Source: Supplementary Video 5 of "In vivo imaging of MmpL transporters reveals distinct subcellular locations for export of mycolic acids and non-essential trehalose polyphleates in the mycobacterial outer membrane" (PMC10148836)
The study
The authors use fluorescence microscopy of growing Mycobacterium smegmatis to find where two inner-membrane transporters sit in the cell: MmpL3, which exports mycolic acids, and MmpL10, which exports intermediates of the non-essential outer-membrane lipids trehalose polyphleates. Mycobacteria are rods that elongate from their poles.

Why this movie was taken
In the other movies MmpL10-mVenus is made from its native promoter. Here the strain is PMM223 (mmpL10 deleted) carrying plasmid pMVL10mVen, which makes MmpL10 fused to the yellow fluorescent protein mVenus from the strong pblaF* promoter. It serves as a control for expression level. Single panel; yellow shows MmpL10-mVenus. No other marker is shown. Live time-lapse, probably on agarose pads with a 100x objective as in the methods; 61 frames. Frame interval and scale are not stated, and no clock or scale bar is seen in the frames checked.

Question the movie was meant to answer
When MmpL10-mVenus is made from a stronger promoter, where is the fluorescence in the cells, and how does it behave as they grow and divide?

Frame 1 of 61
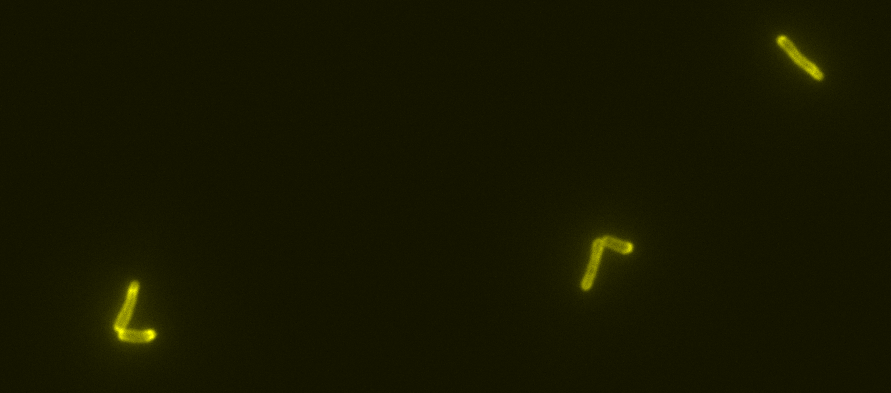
These Mycobacterium smegmatis rods lengthen by inserting new envelope near their poles, usually faster at the old pole, the one inherited from earlier divisions. Building that envelope requires lipids to cross the inner membrane: MmpL3 exports mycolic acids, which are essential, while MmpL10 exports precursors of the dispensable trehalose polyphleates. Here the only MmpL10 is the mVenus fusion, driven by the strong pblaF* promoter, so the movie asks whether extra protein keeps a preferred place or simply fills the membrane as cells grow and divide. The signal reports where the transporter is, not whether it is exporting lipid.

At the start, all five visible cells make the fusion, and it is already widespread. MmpL10-mVenus traces the sides of the rods, as expected for an inner-membrane protein, with additional enrichment toward several ends. Two pairs of cells meet at a sharp angle, probably sisters that have recently undergone the V-snapping separation typical of mycobacteria; the fifth cell is a single rod. If so, the pairs' outer ends are old poles. In both pairs the shorter cell concentrates the transporter at its outer pole. The longer cell of the lower pair has its brightest patch just behind the tip, whereas the longer cell of the central pair is nearly even. The lower pair's junction is almost as bright as its tips, where two poles meet, but the central pair's is barely enriched. Growth cannot yet be judged from one frame.

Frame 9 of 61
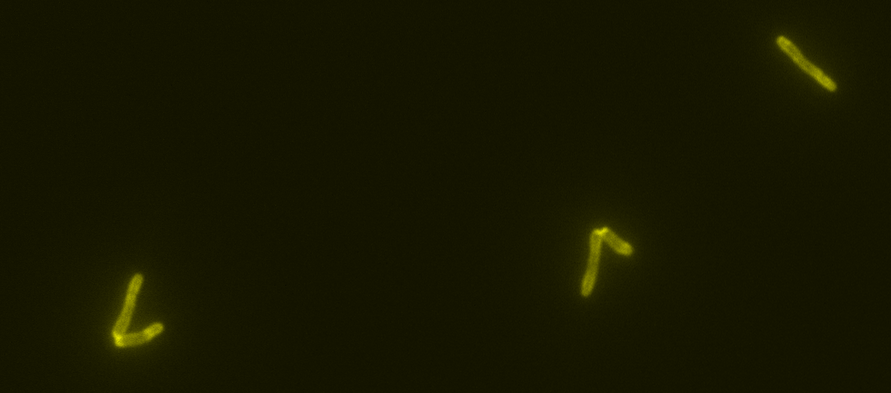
Four of the five cells are clearly elongating, with no new division yet. The single rod and the longer sister in each pair have gained roughly a fifth to a quarter in length and the short sister of the lower pair about a third, but the short sister of the central pair has barely lengthened. The single rod advances mostly at one end, which fits asymmetric polar growth, though a bright patch near its still end drifts slightly inward, so that end may also be growing while its tip is held in place.

In both sisters of the lower pair, the tip extends and leaves the bright patch behind. The patch stays at nearly the same distance from the junction while the gap between patch and tip about doubles, so most of the new length lies beyond it. Probably new envelope is added at or near the old-pole tip, beyond older, transporter-rich membrane, so the patch need not mark the active growth zone. The central short sister, which is hardly growing, still keeps its cap at the very tip. The sister junctions now stand out more, perhaps through retention at the new poles or overlapping membranes. All cells dim together in a single step between frames 4 and 5 and hold steady on either side, so this is a change in illumination or focus rather than gradual bleaching or lost expression, and it accounts for part of the fading at the bright poles.

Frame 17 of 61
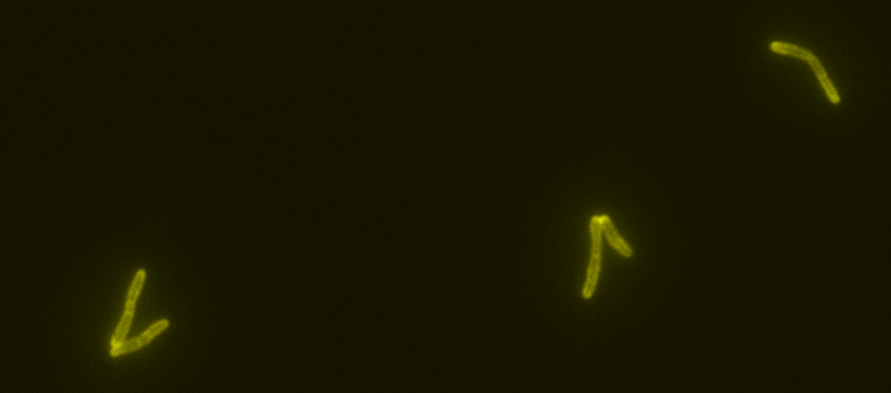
The single rod has very probably divided. A faint transverse band of MmpL10-mVenus forms near its middle from about frame 12, and the straight cell then bends abruptly there between frames 15 and 16, as in V-snapping. In mycobacteria, septation divides the cytoplasm first, and the outer wall layer later tears on one side while the other acts as a hinge. The two arms are slightly unequal, and the hinge is no brighter than the sides.

The longer sisters of both pairs, and probably the short sister of the lower pair, also develop cross-bands, suggesting new septa. A septum contains two apposed membranes, so these bands need not mean active recruitment.

The central short sister now starts to lengthen in earnest. Its tip grows out beyond the bright polar patch, which stays at about the same distance from the junction, as happened earlier in the lower pair. This pair's junction moves outward while the distal ends stay nearly fixed, narrowing the V. The patch position favours old-pole growth with those tips held in place, although growth at the new poles could contribute. The junction signal is resolving into two adjoining poles, so its earlier brightness probably came partly from close membranes. Elsewhere MmpL10 still lines the whole rod.

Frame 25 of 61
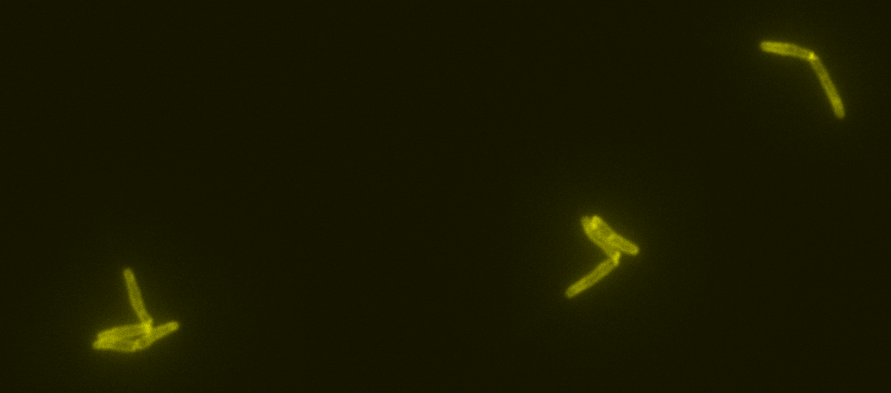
Three more septated cells now split, confirming that the cross-bands in the last note were division sites. Both longer sisters kink abruptly at their bands between frames 17 and 18, swinging their inner daughters alongside the neighbouring sister. The short sister of the lower pair bends at its band between frames 20 and 21. Each snap takes no more than one frame interval, whereas elongation is gradual; high-speed imaging of M. smegmatis puts the separation itself at about 10 milliseconds [PMC4999543]. This fits stress building in the shared outer wall until it tears, although the tear itself is not visible.

The new hinges start with little extra signal, then brighten over several frames. The earlier single rod follows the same course: its hinge goes from equal to the sides to nearly twice as bright, while its two daughters each lengthen by roughly a quarter and the hinge stays nearly still. New MmpL10 may be collecting at the new poles, but two rounded, apposed membranes would also add signal there.

MmpL10-mVenus still outlines every daughter along its length, so division partitions an already widespread membrane pool. Brightness where cells lie side by side is probably summed signal.

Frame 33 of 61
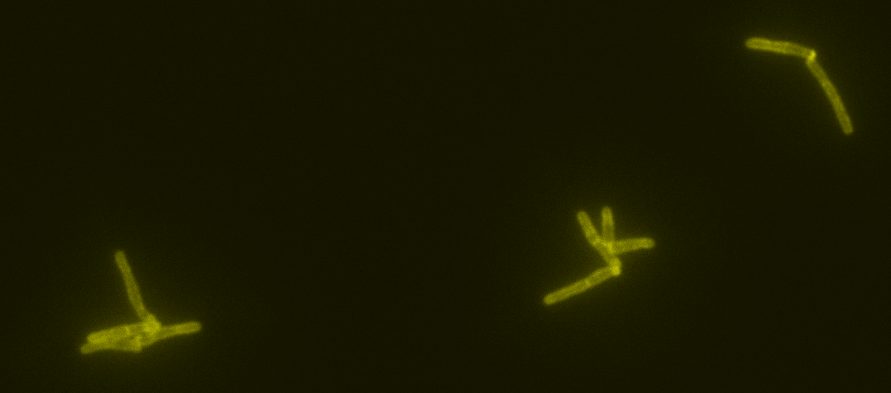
The last undivided cell from the start now divides: the central pair's short sister snaps into a V within one frame interval, between frames 25 and 26. It had grown least early on, so its late division fits a slow start. Lying against a relative did not stop it opening. That overlap adds signal at the new hinge, so transporter enrichment there cannot be judged.

Afterwards growth is gradual. The short sister's two daughters lengthen unequally, with the one pointing away from the cluster gaining more, while the long outer daughter beside them gains roughly a quarter. By frames 32–33 that longer cell has a faint cross-band of MmpL10-mVenus between its middle and inner pole, probably its next septum.

The isolated daughters keep extending outward with their bright hinge almost fixed until about frame 32, when the two young poles begin to slip side by side; both stay bright as they separate. Outward movement alone cannot separate old-pole growth from new-pole growth that pushes the cells apart, but growth at the meeting poles would help them slip. Overexpressed MmpL10 still lines all cells, and bright tips of the newly snapped daughters soften, so no lasting polar confinement appears.

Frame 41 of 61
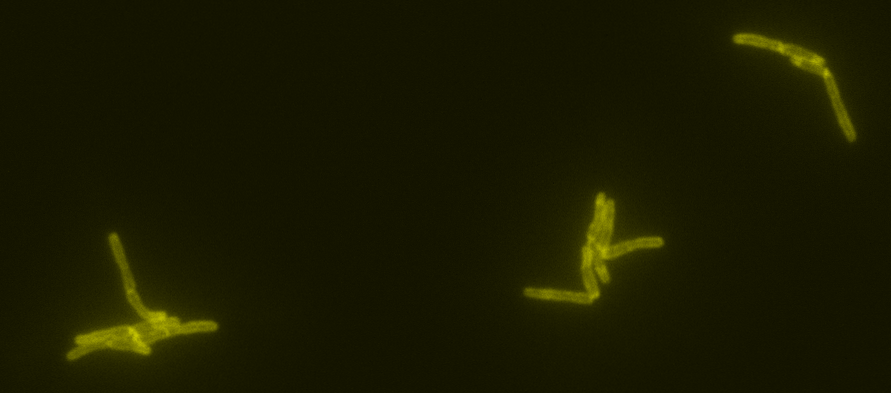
The second round of divisions has begun. Between frames 34 and 35 the central cluster's long outer daughter snaps at its MmpL10-mVenus cross-band, confirming a septum, and its inner daughter swings against the neighbours. One interval later an upward-pointing relative swings over at its own band, and in the isolated pair the longer arm folds, sliding its inner daughter back alongside the other arm.

Sliding also pulls the pair's old hinge apart. The other arm's exposed new pole stays bright, which favours some polar transporter, although the adjacent cell may add signal.

That other arm probably divides next. Its outer half shifts sideways in one jump between frames 37 and 38, pivoting at the cross-band, which then brightens although the cell stays almost straight. M. smegmatis is known to separate without a V when its daughters cannot easily rotate [PMC4999543], and here a relative lies against the inner half. In the lower cluster the upright cell bends slightly at its band between frames 40 and 41. These cells divide about 17–23 frame intervals after birth, a rough cycle length.

The fresh central hinge again starts with little extra signal. MmpL10 still outlines every separable cell, so overexpression leaves it widespread through a second division.

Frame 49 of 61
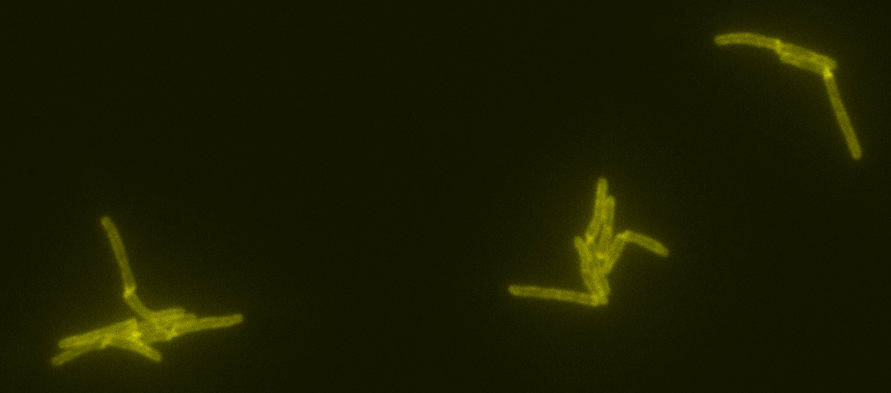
Second-round divisions continue, and the newborn cells then elongate from a widespread MmpL10 pool. The central cluster's right-pointing cell bends sharply near its middle between frames 43 and 44, as expected for V-snapping. If it is the outward daughter born between frames 25 and 26, its cycle took about 18 intervals, within the earlier range.

The upright cell in the lower cluster was already bent at its band. Its outer arm now lengthens by nearly a third while the hinge stays nearly still and brightens to about twice the side signal. No neighbour overlaps this hinge, so crowding cannot explain the rise. MmpL10-mVenus may be accumulating at the new poles, but maturing, closely apposed pole membranes would also add signal. A patch at the base of that cluster's right-pointing cell is probably another division site, though overlap obscures it.

In the isolated group the upper arm's band likewise brightens, and its two sides slip slightly out of line, supporting the nearly straight separation suggested earlier. Elsewhere the outer cells extend gradually, and inner cells slide and fan apart. Their side membranes remain labelled and most outer tips carry little extra signal, so any enrichment favours recent division sites without excluding MmpL10 elsewhere.

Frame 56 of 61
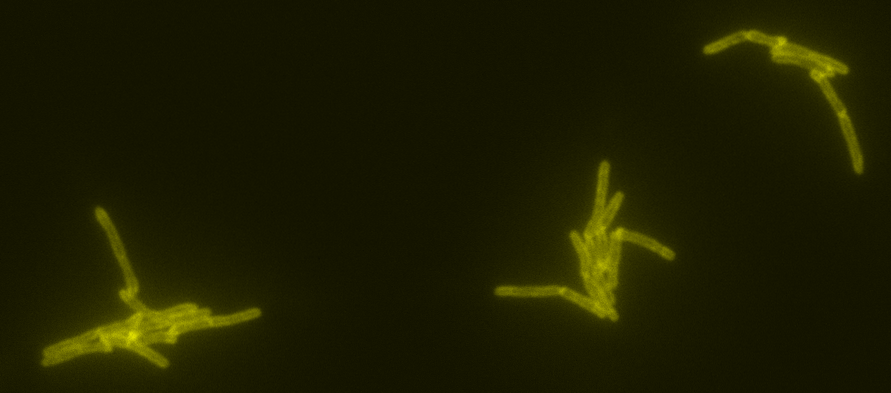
A third round of division has begun. In the central cluster, the outward-pointing cell forms a faint MmpL10-mVenus cross-band near its middle around frame 50, then bends there between frames 52 and 53. It is the outer daughter born between frames 34 and 35, so its cycle took about 18 intervals. No neighbour covers this hinge, which starts only slightly enriched and brightens by frame 56, again after the bend.

In the isolated group, one outer cell snaps at its band between frames 54 and 55, about 17 intervals after the sideways shift that probably marked its birth. The other goes from straight to a bend of about 12 degrees at its mid-cell band between frames 52 and 53, reaches about 16 degrees by frame 54, and holds there. Its inner pole jumps away from the neighbour it once met in that same interval. This is probably a V-snap kept shallow because the inner daughter is pressed against relatives, also about 17 intervals after birth. The band brightens afterwards, as at other hinges. In the lower cluster, the two poles at the upright cell's old hinge also begin sliding past each other, so sisters lose their end-to-end contact well after snapping.

An upright cell in the central cluster tilts outward between frames 49 and 50, probably another snap. It appears to be the upward daughter of the slow short sister, which would make this a late second-round division, about 24 intervals after birth. MmpL10 still lines the sides of every separable cell, with bands and young poles as local maxima.

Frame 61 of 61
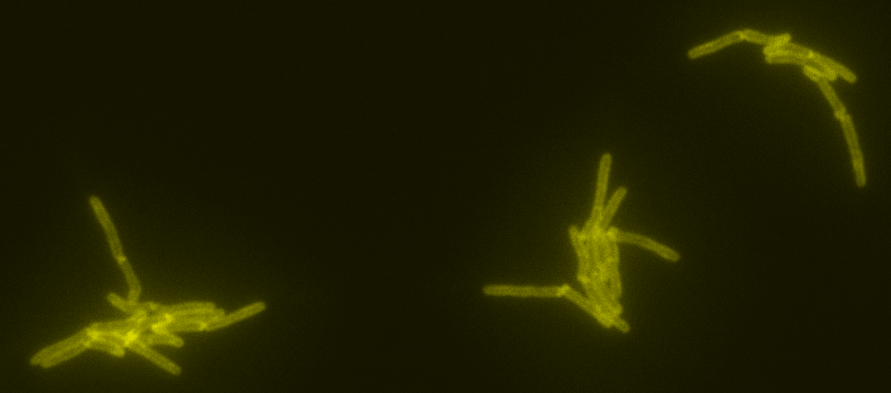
Third-round divisions continue, again with a widespread MmpL10 pool passing to both daughters. The lower cluster's upright outer arm, born between frames 40 and 41, forms a faint cross-band and kinks slightly there between frames 57 and 58, about 17 intervals after birth. Its uncovered hinge starts weak and brightens by frames 60–61, repeating the rise after the bend. The arm's inner pole meanwhile slides past its sister's, leaving that sister's pole free; the signal there falls from about twice to about one and a half times the side level, so strong hinge signal probably owes much to two apposed pole membranes.

That cluster's right-pointing cell tilts abruptly at its base between frames 57 and 58, probably another snap. In the isolated group, the banded outer cell keeps its shallow bend, but by frames 60–61 two poles stand slightly out of line at the bright band, which supports separation. One inner relative gains a band. The central cluster's outward daughter lengthens by roughly a fifth, its hinge nearly still.

Side membranes remain labelled despite repeated dilution by growth. Since the start, total fluorescence has risen about fivefold while brightness per area has changed little, implying continued MmpL10-mVenus synthesis. Overexpressed MmpL10 therefore stays throughout the envelope, with local maxima at septa and young poles; this movie alone cannot show whether native levels differ.

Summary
M. smegmatis extends its envelope near the poles and divides by septation, followed by abrupt V-snapping. MmpL10-mVenus lines the inner membrane throughout. At frame 1, five cells carry the fusion along their sides, with extra signal at several ends; by frame 9 these bright ends have weakened, partly through a one-step dimming of all cells between frames 4 and 5. By frame 17, cross-bands mark probable septa and the single rod has bent at its band (frames 15–16). The other four starting cells snap between frames 17 and 26, the central short sister last. Second-round divisions run from about frames 34 to 44, with one probable late case at frames 49–50, and third-round divisions from about frame 52 onward. Cells that could be followed divided roughly 17–24 intervals after birth; real time is unknown. Elongation is gradual, whereas most clear snaps take one interval or less. A few cells lying against relatives separate almost straight or with only a shallow bend. Daughters then slide alongside relatives, building compact clusters with a few outward-pointing cells. Total fluorescence rises about fivefold while brightness per area changes little, so daughters inherit existing transporter and very probably keep making more.

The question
Expressed from pblaF*, MmpL10-mVenus is found along the whole cell periphery, with local maxima at septa, young poles and, early on, old-pole regions. It is never confined to the poles. As cells grow it stays along the sides, appears in cross-bands before division and passes to both daughters. Frames 1, 17, 33, 49 and 61 show this best, especially in isolated cells. The movie answers clearly for overall distribution, but only partly for enrichment: apposed membranes and overlapping cells add signal. In the paper's companion movies, native-promoter MmpL10-mVenus looks much the same, along the sides with brighter septa and hinges, whereas MmpL3-mVenus forms sharp polar and septal spots, as reported elsewhere [PMC4016276]. Stronger expression therefore does not visibly change the pattern, though display scaling may differ between movies. None of this shows whether the fusion exports lipid.

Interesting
First, uncovered hinges brighten after snapping, from about the side level to one and a half to two times it (frames 16–25, 41–49, 53–56 and 58–61). New poles may gather MmpL10, or their paired membranes may simply round up; the drop when one pole slides free (frames 49–60) favours pairing as a large part. I am confident of the rise, but not its cause; a uniform membrane dye or an unrelated membrane protein, imaged alongside, would separate these.

Second, bright pole regions at frame 1 fade, and in both lower sisters the patch is left behind the extending tip (frames 1–13). The central short sister keeps its bright cap while it hardly grows, then leaves it behind once its tip extends (frames 9–17). Older membrane may retain transporter while new membrane dilutes it; the global dimming step explains only part of the fading. Confidence is moderate; pulse-labelling new wall with a fluorescent D-amino acid while photobleaching or photoconverting MmpL10 would test it.

Third, the central short sister grows less early and divides last (frames 25–26), and its upward daughter also seems late (frames 49–50), suggesting unequal growth that may persist in the lineage. This is one lineage of unknown age, partly hidden by neighbours, so confidence is low. Tracking many lineages with known pole ages, with and without overexpression, would test it.

